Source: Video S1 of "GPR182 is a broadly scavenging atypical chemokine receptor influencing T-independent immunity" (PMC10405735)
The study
The authors examine GPR182, a receptor related to the atypical chemokine receptors, which do not trigger classical G-protein signalling. They test which chemokines it interacts with and what happens to them, using cultured cells that express the mouse or human receptor, and mice lacking it.

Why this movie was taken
To follow a labelled chemokine live on cells given the receptor. HEK293 cells were transiently transfected with mouse GPR182 T2A GFP: receptor and GFP are made together and then split, so GFP (green) marks transfected cells and their expression level but not the receptor's position. Non-green cells in the same field serve as a comparison. Mouse CCL20 labelled with AF647 (red) was added dropwise at 1 min, final concentration 200 nM. The grey image appears to be transmitted light. Single panel, live Leica SP5 confocal imaging; the printed clock (min:s) runs from 00:00 to 19:56. Scale bar 10 µm.

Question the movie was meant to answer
After the labelled chemokine is added, where does its signal appear over time, and does this differ between green and non-green cells?

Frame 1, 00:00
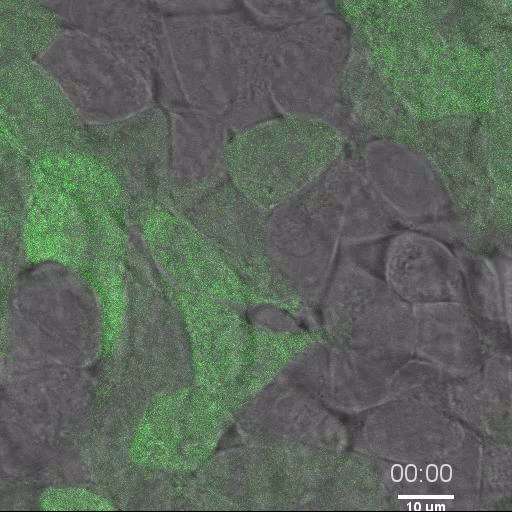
These HEK293 cells, packed into a near-confluent layer, form a mosaic: transient transfection gave some cells many plasmid copies, some few and some apparently none. GFP fills the expressing cells diffusely, as expected of a free protein split from the receptor at the T2A site, and its brightness differs severalfold between neighbours. GPR182 output should roughly follow that brightness, but GFP cannot show how much receptor has reached the plasma membrane. Cells without detectable GFP lie directly against expressing ones, so both will meet the same chemokine.

CCL20 classically signals through CCR6, a G-protein-coupled receptor. Atypical chemokine receptors instead typically bind chemokine without classical G-protein signalling, and many carry it into endosomes and on to lysosomes, lowering its extracellular level. The experiment asks whether GPR182 handles CCL20 this way. Surface binding should put AF647 along the outlines of expressing cells, and endocytosis should then produce internal puncta. Uptake independent of the receptor, such as bulk fluid uptake, should also appear in GFP-negative cells.

The system is now at its pre-ligand baseline, a minute before addition. No cell shows a distinct CCL20-AF647 rim or puncta. The very faint tint within a few GFP-negative cells averages to no excess AF647 signal, so it is image background, and these cells give a near-zero baseline for judging later uptake.

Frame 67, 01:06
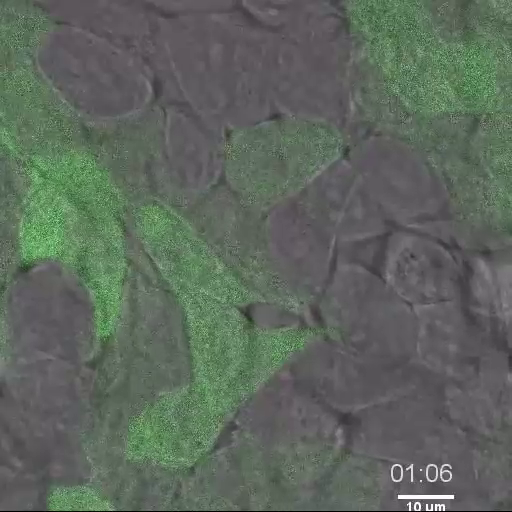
The system is still essentially at baseline: six seconds after the nominal addition, no cell carries a CCL20-AF647 rim or internal puncta that stands out from the background. The faint tint in some GFP-negative cells was there before ligand, so it cannot be chemokine uptake.

This silence says little about GPR182 yet. A chemokine of roughly 10 kDa diffuses across tens of micrometres in seconds, but would need many minutes or longer to cross millimetres of still medium. Arrival at these cells therefore probably depends on how the added drops mix, and then on entry into the narrow clefts of this packed layer.

The GFP mosaic is unchanged, with the same bright, dim and negative neighbours, so the comparison remains intact. Cell outlines shift only slightly, probably from small movements or focus drift rather than a response to CCL20, since they shift before addition too.

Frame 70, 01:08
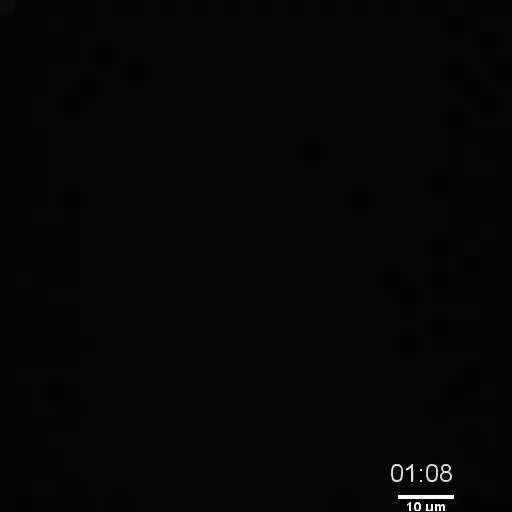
The cells cannot be read at this moment: GFP, CCL20-AF647 and the transmitted-light image all go dark together within two seconds, while the clock keeps running. No cellular process would do this. Quenching or loss of GFP would still leave the cell outlines visible, and even detached or lysed cells would leave a bright transmitted-light background. Image acquisition was therefore interrupted, probably while the chemokine was dripped in by hand.

If so, the frame at 01:06 may have come before the ligand, and my earlier reading of it as six seconds after addition should be loosened: its lack of CCL20 signal is best treated as more baseline, not as a delay in delivery or binding.

Any binding that begins during this gap will go unseen. When the image returns, the first frames may already show chemokine on cells, so they will set only a latest time for its arrival, and the dish or focus may have shifted slightly.

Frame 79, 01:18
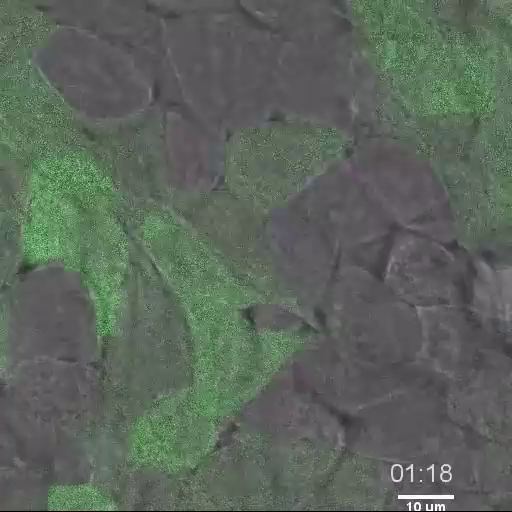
The cells return intact after about ten seconds of darkness, still a packed mosaic of bright, dim and GFP-negative neighbours, which confirms that the blackout was an interruption of imaging and not a cellular event. Diffuse GFP within sharp cell boundaries argues that the bright cells have not lysed during the addition.

No expressing cell yet shows a distinct CCL20-AF647 rim or internal puncta, and the clefts between cells show no clear labelled fluid. The faint tint in some GFP-negative cells resembles the baseline tint, so it is not evidence of uptake. If CCL20 were already at 200 nM around these cells, a receptor with typical chemokine on-rates should start filling within seconds. The likeliest reading is therefore that little ligand has reached this spot, although bound chemokine could be present below detection. Internal puncta would be expected later still, since endocytic vesicles need time to gather and concentrate cargo.

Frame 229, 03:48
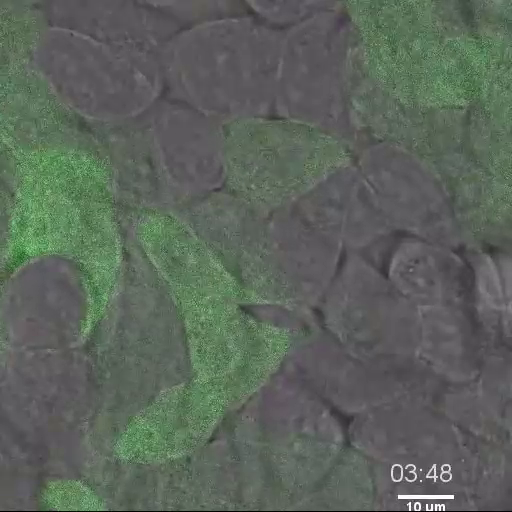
The expressing cells still carry no CCL20-AF647 rim or internal puncta that I can separate from noise, almost three minutes after the nominal addition. Faint warm flecks along some borders of GFP-positive cells come and go, so they do not yet count as binding. With ligand at 200 nM, a typical chemokine receptor should be well on its way to equilibrium within a minute. The delay therefore probably reflects slow mixing through still medium and into the clefts, though surface GPR182 could also be too sparse for bound chemokine to be detected. Because no labelled fluid is visible in the clefts, the frames cannot decide between these.

GFP-positive and GFP-negative cells alike show gradually smoother, rounder profiles, and a boundary between two GFP-negative neighbours has become clear. A small focus drift, perhaps with some settling after the disturbance, explains this better than a GPR182 response, which should favour expressing cells.

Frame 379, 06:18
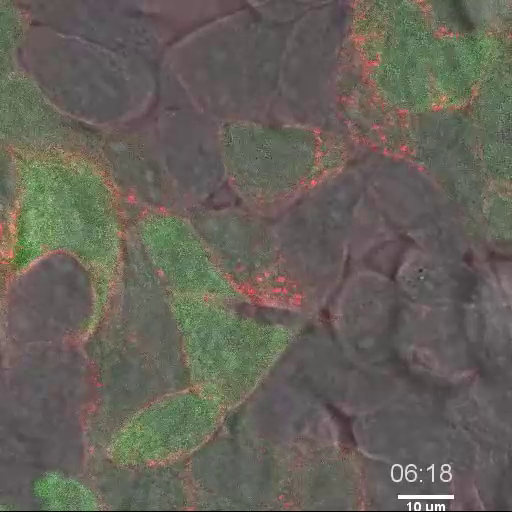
GPR182-expressing cells are now capturing CCL20 and apparently taking it in. CCL20-AF647 begins to lift above background along GFP-positive borders at about 03:55, lines them faintly by 04:30, and forms clear rims by 05:04. Puncta appear by 05:28, then brighten and multiply. Those set in from the edge, as in the dim cell beside the bright elongated profile, are probably early endosomes concentrating chemokine, though some at the borders could be surface clusters.

Clefts between GFP-negative cells gain a weak tint, so ligand reaches these cells too, yet their interiors stay almost free of puncta. That argues against bulk fluid uptake and for receptor dependence. Rims where a negative cell abuts a positive one probably belong to the latter. Late, gradual arrival of ligand now explains the earlier silence better than sparse surface receptor.

CCL20 also draws a thin line across the upper waist of the bright elongated profile by 05:04 and rings its lower oval end by 06:18, before clear internal puncta form there. Surface-bound ligand at those borders suggests a row of three bright cells, not one.

Some dim cells hold the densest puncta, so GFP brightness does not simply predict uptake; the amount of receptor at the surface or trafficking rate may matter more.

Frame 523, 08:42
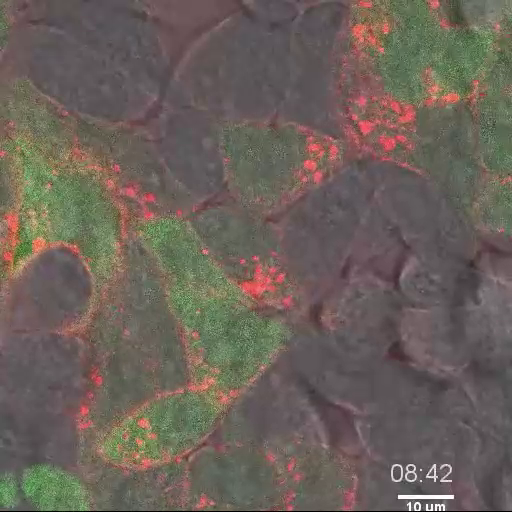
GPR182-expressing cells are now moving captured CCL20 into larger internal compartments. In the dim cells, the fine puncta present at 06:18 give way by about 07:30 to bigger, brighter bodies, which crowd the cytoplasm beside smooth, vesicle-free areas that are probably nuclei. Early endosomes fusing while new cargo keeps arriving would explain this, though single fusions cannot be followed here. Without a compartment marker, lysosomal delivery remains a guess, although GPR182 in cells given CXCL9 for 20 minutes met both EEA1 and LAMP1 compartments (PMC8748779).

The row of bright cells runs later. Its lowest cell keeps mainly a rim until about 06:40, then shows first internal puncta by about 06:50, and they fill the end away from its probable nucleus by 08:42. The middle cell gains puncta near the shared border over the same minutes. Rims persist on many expressing cells, so surface binding continues alongside uptake. In other work, GPR182 internalises without ligand (PMC10646305), which could sustain this import.

GFP-negative interiors remain almost empty beside loaded neighbours, strengthening receptor dependence. My earlier comparison of dim and bright cells needs caution, because an optical section through a nucleus misses much of a cell's vesicle-rich cytoplasm.

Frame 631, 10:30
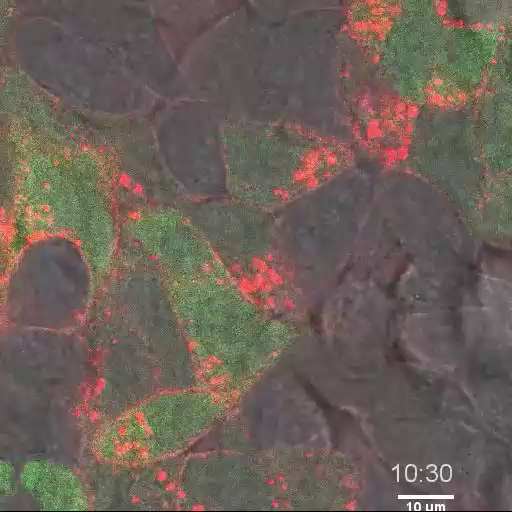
GPR182-expressing cells keep loading CCL20 and are gathering it on one side of the cell. In the dim cells, the separate bodies of 08:42 pack by about 09:54 into dense clusters beside the smooth area that is probably the nucleus. The bright cells' clusters also fill out. Such one-sided gathering would fit dynein carrying endosomes along microtubules toward the centrosome, as in other cells, though neither is labelled here. Crowding also qualifies my fusion reading: some larger bodies may be several touching vesicles that the optics cannot separate.

Rims persist while the internal load grows, so the surface still offers binding sites. Receptor recycling or delivery of unoccupied receptor could supply them; these frames cannot tell which.

GFP-negative interiors remain almost empty. The very bright rounded profiles at the field's edge also show little CCL20, so high GFP does not guarantee visible uptake in this section; poor receptor surface delivery or the section's position could explain that.

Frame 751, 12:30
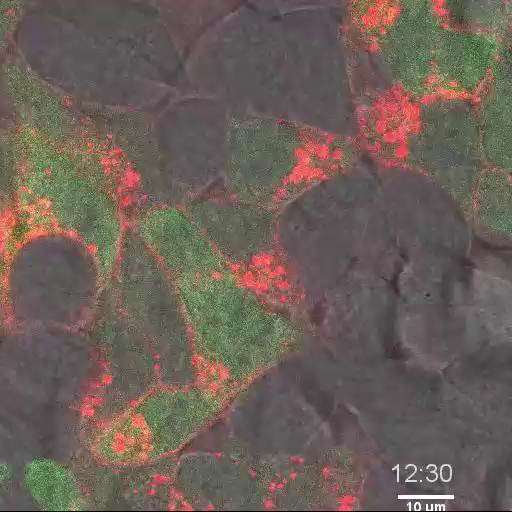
GPR182-expressing cells are still adding to their CCL20 stores, now mostly by filling the pools they have already formed. The strongly labelled area in this section grows about 1.4-fold from 10:30 to 12:30. The lowest cell of the bright row contributes clearly: its strongly labelled area nearly doubles. In the dim cells the juxtanuclear clusters stay in place, and bodies that were separate now touch or merge within the optics' resolution. Continued delivery of endosomes to an established central pool would fit. The brightest dim-cell pools already approach the display's ceiling, so a further gain in them could go unseen.

Slower cells are catching up: beside the upper end of the bright row, a few isolated bodies become a dense group. Some of that gain may be vesicles entering the section, because the border between two GFP-negative neighbours fades over the same period, suggesting focus drift.

Thin rims persist on expressing cells, so ligand outside is probably not yet exhausted and some receptor remains available at the surface. GFP-negative interiors remain almost empty.

The growing signal does not show that CCL20 stays intact. AF647 is largely insensitive to pH and can outlast its protein, so lysosomal breakdown could already be under way without dimming these bodies.

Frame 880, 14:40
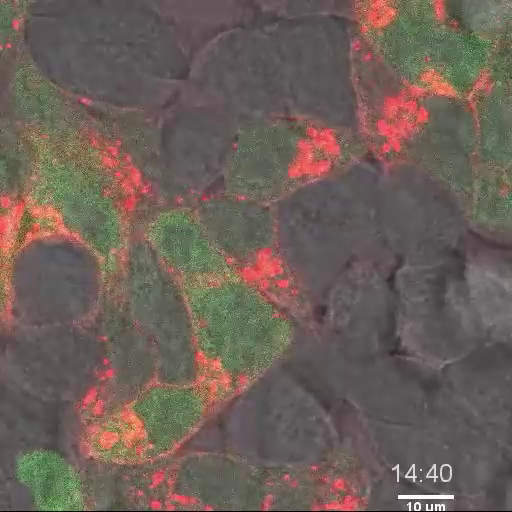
The dim GPR182-expressing cells are now drawing their CCL20 inward into tighter central pools, while the bright cells still gain. In the two dim cells beside the large GFP-negative pair, loose bodies and fine surrounding puncta become compact, knobbly masses by about 13:34, then change little, while the cytoplasm around them clears. Inward transport and fusion of endosomes, outpacing the arrival of new ones, would produce this. A smaller outline is not evidence of CCL20 loss, because the same cargo may simply be packed closer. The masses often enclose an unlabelled core, possibly the centrosome or Golgi region, though neither is marked.

Uptake has probably slowed rather than stopped. The strongly labelled area across the section grows by about a sixth in these two minutes, against about two fifths in the two before. The lowest cell of the bright row gains most clearly. Thin rims and scattered border puncta persist.

Within the bright row, CCL20 again marks the waist between the upper two smooth, GFP-filled areas. Because a thin line of surface ligand lay there before puncta formed, it is probably the border between two cells, now broadened by vesicle-rich cytoplasm beside it.

GFP-negative interiors remain almost empty, so the labelled pools still track expression of the construct.

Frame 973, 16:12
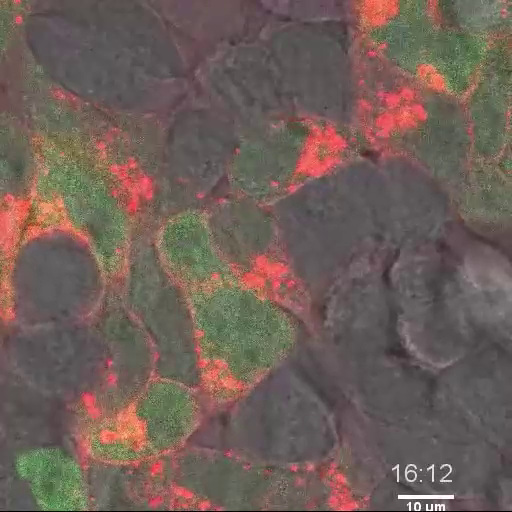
The bright GPR182-expressing cells are still filling, while the dim cells mainly rearrange pools they already hold. From 14:40 to 16:12 the strongly labelled area grows by about a quarter in the lowest cell of the bright row. In the dim cell left of the large GFP-negative pair, the knobbly mass tightens into a wedge without enlarging, and its unlabelled core is largely filled by the end. That weakens my suggestion of a fixed centrosome or Golgi region there. The long chain of bodies in the dim cell beside the left-hand bright cell also shortens into a group, so inward gathering continues where it began later.

The neighbouring dim cell's mass instead looks looser at 16:12, with small puncta around it. Those could be new endosomes arriving or recycling carriers leaving. The GFP-negative cells, however, lose their smooth look and gain a folded, lace-like surface while labelled fluid fills widening gaps beside them. The section may be nearing the tops of the cells, or the cells may be rounding up, so part of the apparent gain could be cytoplasm newly in view.

Thin rims persist, so some surface binding probably continues. GFP-negative interiors remain almost empty after more than ten minutes of neighbouring uptake.

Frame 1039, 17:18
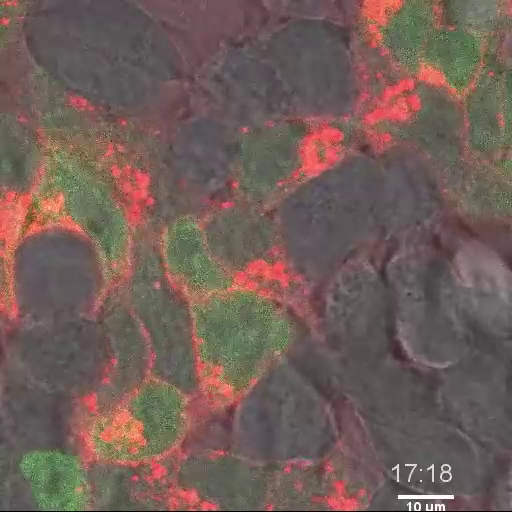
GPR182-expressing cells show more CCL20 in this section again, as well as rearranging it around their centres. The strongly labelled area grows by about a sixth from 16:12 to 17:18, mostly in the bright row and in the dim cell beside the left-hand bright cell. Continued uptake would do this, but so would a section rising into vesicle-rich cytoplasm, and these frames cannot divide the gain between them.

In the dim cell left of the large GFP-negative pair, the labelled area does not grow. Its wedge rounds up and the unlabelled core reopens by about 16:44, then persists to 17:18 within a ring of bodies. I was therefore too quick to discount a central organelle when the core filled: endosomes held around a centrosome or Golgi region remain plausible, with the core slipping out of the section for a time. In the neighbouring dim cell, the loose mass draws into a slanting band, so its earlier loosening was not lasting dispersal.

Rims look stronger along the bright row, which shows that CCL20 remains at the surface but not that binding has risen. An upper GFP-negative cell now has a ragged fringe, as a section near a ruffled or blebbing cell top would show. GFP-negative interiors remain almost empty, even in the round cell partly wrapped by loaded neighbours.

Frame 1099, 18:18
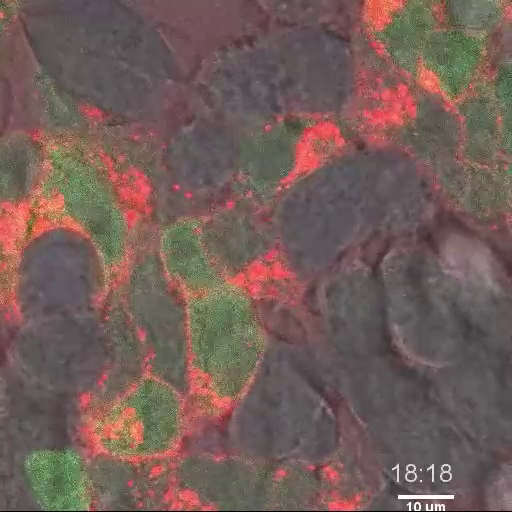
GPR182-expressing cells now keep regrouping their CCL20 stores, with little further gain: the strongly labelled area has nearly levelled off since 17:18. In the dim cell left of the large GFP-negative pair, the ring closes again into a wedge with a tail along the border. The neighbouring dim cell's slanting band rounds into a broader mass. In the lowest, rounded cell of the bright row, the pool opens around a core that holds GFP. Because GFP is free in the cytosol, that core is probably cytoplasm between endosomes rather than the lumen of one swollen vesicle, and it could house a centrosome.

The middle cell of the bright row loses its pointed shoulder, its free edge moving inward by about 4 µm, mostly after 17:38, while its rim and basal cluster persist. Labelled fluid enters the space it leaves. It may be retracting a protrusion or rounding up, but neighbouring outlines, including GFP-negative ones, change too, and the upper GFP-negative cells grow more ragged and granular. A section shifting toward the cell tops is at least as likely. Neither reading implies a response to CCL20, since cells without the receptor construct change as well.

GFP-negative interiors remain almost empty.

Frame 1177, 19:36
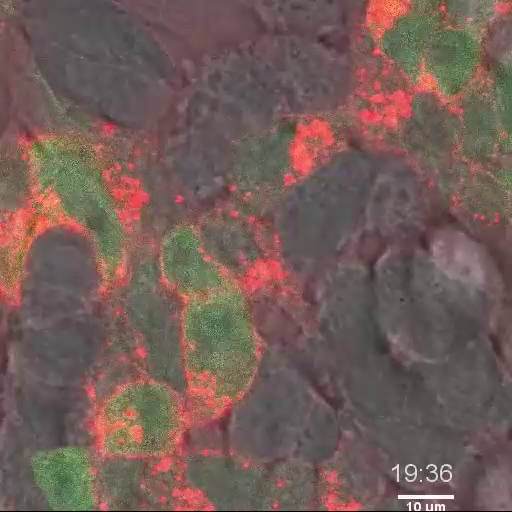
GPR182-expressing cells end much as they were at 18:18, keeping their CCL20 in central pools that loosen and regroup without clearly growing or emptying. In the dim cell left of the large GFP-negative pair, the wedge's tail shrinks to a few bodies as the mass becomes knobbly. The lowest rounded bright cell's pool separates into distinct bodies, supporting a cluster of endosomes over one swollen vesicle.

The GFP-negative cells change most in this interval. The border within the large pair reappears, and by about 19:22 its right-hand cell shows several rounded, vacuole-like profiles, while the upper GFP-negative cells look pitted and fringed. A section reaching their upper surfaces would show folds and blebs like these; real blebbing or vacuolation from stress during imaging is also possible. The profiles hold no distinct CCL20, so they are not a second uptake route.

Rims persist on expressing cells, while GFP-negative interiors remain almost empty after some fifteen minutes beside loaded neighbours. CCL20 thus went from surface to puncta to central pools almost only in transfected cells, strongly suggesting GPR182-dependent uptake. Without GFP-only cells, an effect of transfection itself is not excluded, and neither CCL20 breakdown nor its removal from the medium was measured.

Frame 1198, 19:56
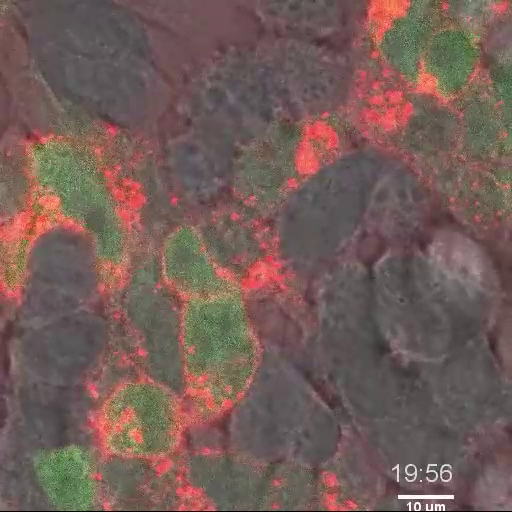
GPR182-expressing cells keep their CCL20 stores almost unchanged over these last twenty seconds, with only local regrouping inside the central pools. In the dim cell left of the large GFP-negative pair, the mass briefly stretches along the border, then draws up around a small, weakly labelled core, leaving one body behind. The neighbouring dim cell's pool resolves into more distinct bodies around its own gap. Rearrangement within seconds fits mobile endosomes loosely held near a cell centre better than a single fused compartment, although small shifts of the optical section could also open or close such gaps.

The upper and middle cells of the bright row are still separated by a line of CCL20 continuous with their outer rims. It lies where surface ligand first drew a border, which supports separate cells, though no membrane marker confirms it.

Rims persist on expressing cells and GFP-negative interiors remain almost empty, the rounded profiles in the large pair included, so the final state still supports GPR182-dependent uptake, with the cargo's fate unresolved.

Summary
HEK293 cells transfected with GPR182 T2A GFP capture CCL20-AF647 at their surface, take it in and gather it centrally. GFP marks expressing cells, not receptor position. At 00:00 no cell carries distinct chemokine signal. Imaging blacks out at about 01:08–01:18, probably during addition, and no clear binding is seen by 03:48, most likely because ligand mixes slowly into this packed layer. CCL20 begins to line expressing cells at about 03:55, forms clear rims by 05:04 and appears in puncta by 05:28. In dim cells, larger bodies fill the cytoplasm by 07:30 and cluster beside probable nuclei by about 10:00; the bright row of cells loads later, from about 06:50. These bodies are probably endosomes, possibly gathered by dynein, although neither is labelled. Dim-cell pools tighten from about 13:30 and then regroup, while the strongly labelled area across the section keeps growing, mainly in bright cells, until about 17:18 and then levels off. A section shifting toward the cell tops may explain part of the late gain, and the brightest pools approach the display's ceiling. Rims persist throughout, so surface chemokine remains alongside the internal store. Breakdown, recycling and removal from the medium were not measured.

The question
The movie clearly answers where CCL20 goes and whether the cell types differ. In GFP-positive cells it moves from rims (05:04) to puncta (05:28–06:18) to juxtanuclear pools (10:30, 17:18, 19:56). GFP-negative cells stay almost free of puncta, although labelled fluid fills gaps beside them, which argues against bulk uptake; rims where they touch expressing cells probably belong to those neighbours. Dim GFP-positive cells also load strongly. The movie answers only partly whether GPR182 is the cause: the difference strongly suggests it, but GFP-only cells are absent. Puncta location is inferred from one optical section, without membrane or organelle markers.

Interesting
1. GFP brightness does not predict CCL20 load: some dim cells hold dense pools, while very bright rounded profiles at the field's edge show little. Receptor delivery to the surface, trafficking or cell health may limit uptake. Confidence is moderate, because section height biases the comparison. Surface-tagged receptor, a viability dye and whole-cell z-stacks would test it.

2. Rims persist for about fifteen minutes while cargo accumulates inside. Recycled or newly delivered receptor may replenish the surface; GPR182 is known to internalise without ligand (PMC10646305). The persistence is clear; the cause is a guess. Ligand washout, pulse-chase with a second-colour CCL20, and recycling or synthesis inhibitors would separate these.

3. Central pools repeatedly open and close around a weakly labelled core (open at 17:18, closed by 18:18). Mobile endosomes may be loosely held around a centrosome or Golgi region. Confidence is low to moderate: over the same minutes GFP-negative cells turn ragged and show rounded profiles by 19:22, suggesting focus drift, rounding or blebbing. Fast z-stacks with centrosome, Golgi, Rab5, Rab7 and LAMP1 markers, plus nocodazole or dynein inhibition, would test this.

